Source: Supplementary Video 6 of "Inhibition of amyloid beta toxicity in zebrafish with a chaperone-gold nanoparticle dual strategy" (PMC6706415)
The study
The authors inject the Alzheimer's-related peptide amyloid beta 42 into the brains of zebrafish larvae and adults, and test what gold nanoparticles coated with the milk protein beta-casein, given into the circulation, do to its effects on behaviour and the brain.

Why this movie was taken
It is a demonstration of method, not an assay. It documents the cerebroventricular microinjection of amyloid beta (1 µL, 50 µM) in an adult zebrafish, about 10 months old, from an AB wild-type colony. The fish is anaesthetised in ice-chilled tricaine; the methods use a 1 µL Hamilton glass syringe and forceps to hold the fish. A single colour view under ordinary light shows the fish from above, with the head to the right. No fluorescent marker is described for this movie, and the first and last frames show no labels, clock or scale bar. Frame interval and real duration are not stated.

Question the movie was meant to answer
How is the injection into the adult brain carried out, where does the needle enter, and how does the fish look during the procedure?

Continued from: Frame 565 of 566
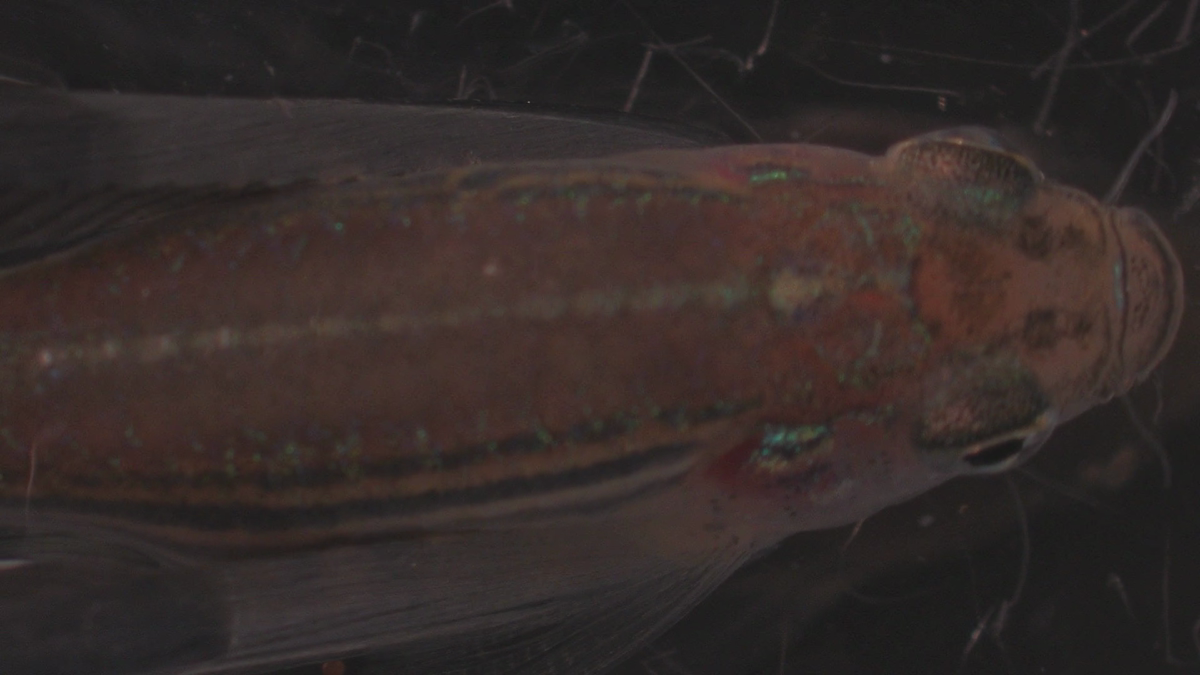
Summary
The adult brain lies under thin skull, and its ventricles hold cerebrospinal fluid that can carry an injected peptide beyond the needle track. Tricaine blocks voltage-gated sodium channels and chilling slows nerve and muscle, which fits the limp posture seen throughout. Real times are unknown, so times are frame numbers.

Forceps hold both flanks from the first frame. The fish breathes visibly: gill cover and lips beat about every 8 to 9 frames until about 199, then every 4 to 5 (a faster rhythm or a change in playback), then about every 7, with the last clear beat near 266. The needle hovers at the midline from about 178. Between about 263 and 335 it comes down and the head is tipped snout-down beneath the fluid. From 338 the head rises again. From 375 to 496 the fish is jolted, rolled and carried while the needle keeps one site on the head. Between 496 and 497 the head recoils as they part. A small red spot then marks the site through 565. No clear C-bend or swimming bout appears, and many slides move with the forceps. Amyloid beta release and ventricular entry are never visible.

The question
The movie answers partly. The needle comes obliquely over the snout and far eye to the dorsal midline just behind the redder patch between the eyes, probably over the front of the optic tectum, while forceps hold the flanks. The dark taper seen around 305–351 is the needle end viewed through fluid, not evidence of entry. Better evidence is the fixed site on a moving head (378–496), the one-frame recoil (497) and the new red spot (500–565), which together make a puncture of the skin and probably the thin skull likely. Depth and fluid delivery remain unseen. In an established adult protocol, the skull over the optic tectum is first slit with a needle and the solution is then injected through a glass capillary (PMC3208640), so the needle here may be piercing as well as, or instead of, delivering. The fish looks limp, without struggle or streaming blood; its strong breathing beat stops as the needle comes down and does not visibly return to that strength. Recovery is not shown.

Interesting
The breathing beat is lost near 267 as the needle reaches the fluid and the head is tipped down. It could be a mechanical block by needle or forceps, a reflex pause or deepening anaesthesia. Confidence is high that the rhythm weakens sharply, low for its cause, because tilt also changes the view of the gill. Low oxygen during injection could itself affect the brain. Timed recordings of gill beat and heart rate in gripped, sham-injected and untouched fish would separate these.

A discrete red spot appears at the needle site and does not spread. It probably marks a small bleed, which might add inflammation to any amyloid beta effect. Confidence is moderate, since bruising beneath the skin could look alike. A vascular reporter and histology of sham-injected fish would test it.

The needle drags the head before release. This suggests a lodged tip that loads the tissue mechanically; confidence is fairly high for lodging, low for brain strain. Force sensing, dye tracing and glial-injury markers in vehicle-injected fish would test this.

